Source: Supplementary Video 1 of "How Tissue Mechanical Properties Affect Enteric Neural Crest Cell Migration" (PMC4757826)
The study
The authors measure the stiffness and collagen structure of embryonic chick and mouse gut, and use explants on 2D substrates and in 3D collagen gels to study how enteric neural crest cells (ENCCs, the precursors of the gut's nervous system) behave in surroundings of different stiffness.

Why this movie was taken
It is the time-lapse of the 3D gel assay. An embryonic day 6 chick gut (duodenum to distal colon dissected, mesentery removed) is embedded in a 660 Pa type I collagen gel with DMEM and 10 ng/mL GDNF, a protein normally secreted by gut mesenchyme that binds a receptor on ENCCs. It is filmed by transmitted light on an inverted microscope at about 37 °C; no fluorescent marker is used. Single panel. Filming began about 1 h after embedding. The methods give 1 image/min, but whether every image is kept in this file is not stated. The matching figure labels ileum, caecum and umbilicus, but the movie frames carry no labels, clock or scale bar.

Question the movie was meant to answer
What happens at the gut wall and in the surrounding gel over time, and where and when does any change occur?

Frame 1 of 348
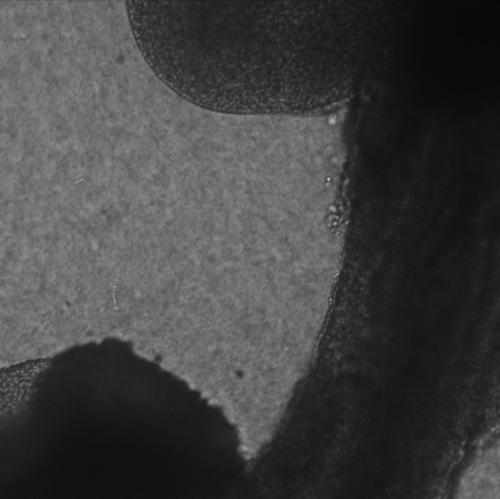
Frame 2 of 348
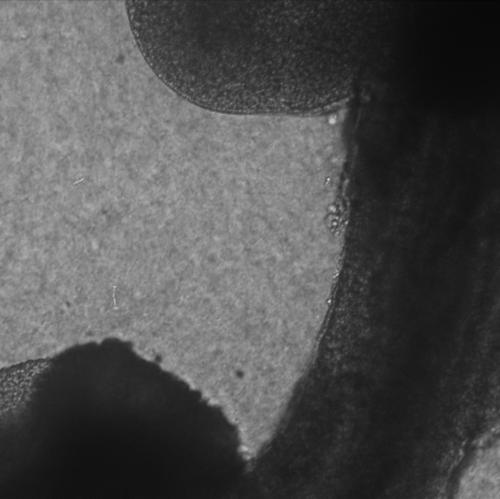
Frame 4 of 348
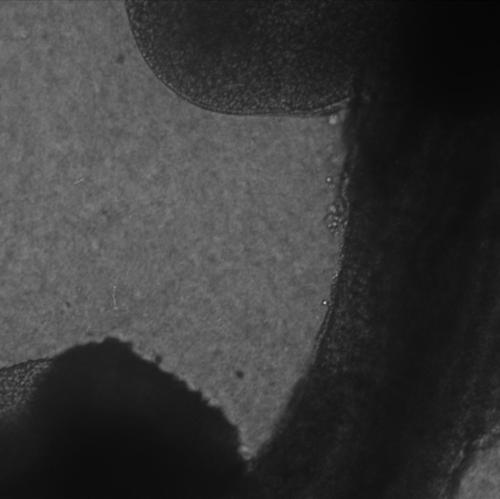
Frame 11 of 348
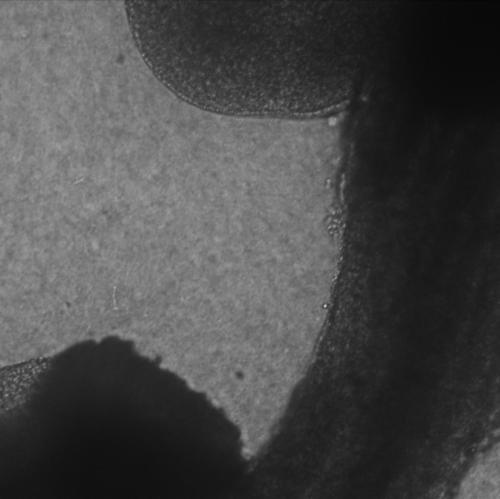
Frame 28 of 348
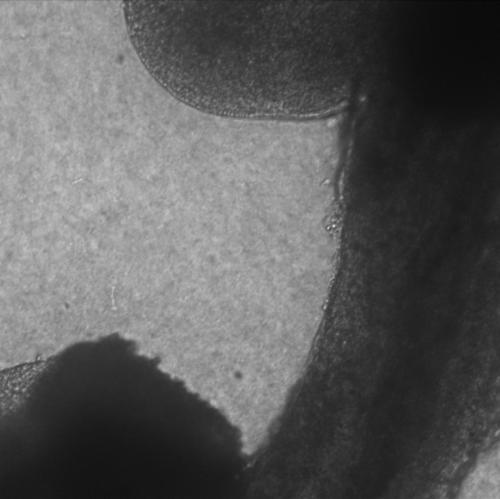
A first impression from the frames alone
Gel displacement reverses as mass emigration begins. Seen: the dark mark near the lower ileum moves slowly away from the wall until about frame 100, then turns back toward it by frames 110-121, while still just outside the main cell front. The bud's free edge also expands early and later draws back. Established: mesenchymal and neural crest cells can pull on collagen. Inference: the turn may mark when summed traction first exceeds the push of the settling tissue, a mechanical onset for invasion. Stage or explant drift that changes direction is a real alternative because there is no fixed reference.

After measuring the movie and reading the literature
Gel beside gut drifts out, then turns back
In one movie the collagen beside an embryonic chick gut moves away from the gut and then back toward it while cells pour out, but the turn starts far from the gut and is weakest beside it, so drift of the sample and already-known cell pulling cannot be told apart.

What cannot be done comes first: the cause of the turn needs embedded beads, a dish-fixed reference, guts without GDNF and blocked contractility, none of which these files contain. The turn is also absent from the only other movie, in 2 of 74 gel windows left of the gut and 0 of 14 on the right.

In this one explant the reversal is real. Collagen texture moves away from the ileum and then back in 44 of 44 trackable windows, far above the fit residual. It is confined to one axis; along the other only 6 of 44 turn. The bud's left edge expands and draws back. The dark mark chosen by the first reader does not show the turn: it stalls, and a pale body appearing on its right creates most of the apparent reversal.

The pattern does not resemble a local tug starting at the wall. The farthest gel turns first, at frames 54-84, gel nearer the wall at about 99-104, and the nearest column last; the return shrinks from 6.6 to 1.6 pixels toward the wall. The gradient along this axis stays compressive from frame 14 to 236, and the ileal wall keeps advancing. An injected pull near the front was detectable. The plainest reading is a waning push by the ileum plus a shared shift toward it.

How much of that shift is drift? One rigid motion accounts for 87% of the gel's movement along the axis after the turn, but misses the junction and ileum by 3.6 to 6.4 pixels. Drift is therefore a large possible part, not the whole. Long-range pulling by the cell halo could supply some: outgrowth takes off at frames 75-90, and far gel in the second movie converges on the gut in 13 of 16 and 14 of 14 windows. Against this, some far windows turn before the take-off, and convergence on the right of the second movie runs from the start.

The biology behind the idea is in print. The source paper states that these cells pull on the gel (its Figure S5 could not be opened). Beads move toward the mouse enteric crest front. Around cancer spheroids, collagen is pushed out at the surface and pulled in farther away, before invasion, and far gel can move inward before migration while a spheroid expands. What is left is the timing and order of a turn in a single gut explant, with no tested cause; the claim of a mechanical onset for invasion is not established.

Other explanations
1. ENCC traction as main cause of the return (about 25%). For: outgrowth takes off f75-90, near the turn; the paper says PIV showed ENCCs pull on the gel; beads move toward a mouse ENCC front; Movie 2 far gel converges, 13/16 and 14/14. Against: near gel turns last and returns least, where pulling from the visible front should act first; Movie 2 lacks a turn (2/74, 0/14); right-side convergence there starts at once, without waiting for cells. Many x=25-50 windows turn at f54-64, before the take-off.
2. Pure rigid drift or rotation (about 10%). For: 87% of gel x-motion; no fixed reference. Against: tissue residuals 3.6-6.4 px.
3. Relaxation after early swelling (about 5%). For: push peaks then wanes. Against: far gel overshoots its start by 7 px at f200 while the wall advances.
4. Focus change: rejected for gel texture; a pale body beside the dark mark explains that mark's apparent turn.

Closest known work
Nearest: PMC4896628 (opened), cancer spheroids: collagen at the surface is pushed outward by growth while collagen 30 micrometres away is pulled inward; contraction precedes invasion. Same near-push/far-pull layout; differs in tissue and in having pulling established. 
PMC4757826 (source, opened): ENCCs pull the gel in this assay. 
PMC12876838 (opened): beads move toward the mouse ENCC front, raised by EDN3, relaxed by BQ788; measured after 1-2 days of culture. 
PMC11069407 (opened): far gel moves inward before migration even while the treated glioma spheroid expands. 
PMC7192581 (opened): inward only; never saw outward deformation. 
PMC4791242 (opened): large contraction before invasion. 
PMC11078555 (opened): tumour explants displace collagen. 
Left as new: only the timing and far-to-near order of a turn in one gut explant, cause untested.

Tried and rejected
Dark mark as evidence for a turn: rejected, it stalls beside a newly visible pale body. Pure rigid motion: rejected as complete, though it fits 87% of gel x-motion. Local pull spreading from the wall: order and size run the other way. Focus and splice artefacts: excluded for the gel turn. Bud bottom and wall y=350 edge traces: too noisy, unused. Tissue texture tracking: correlations 0.5-0.9, supportive only. Movie 2 ring mark as reference: unknown whether fixed to the dish. Movie 2 near-gel outward creep: mixed, 9 of 16, not relied on.

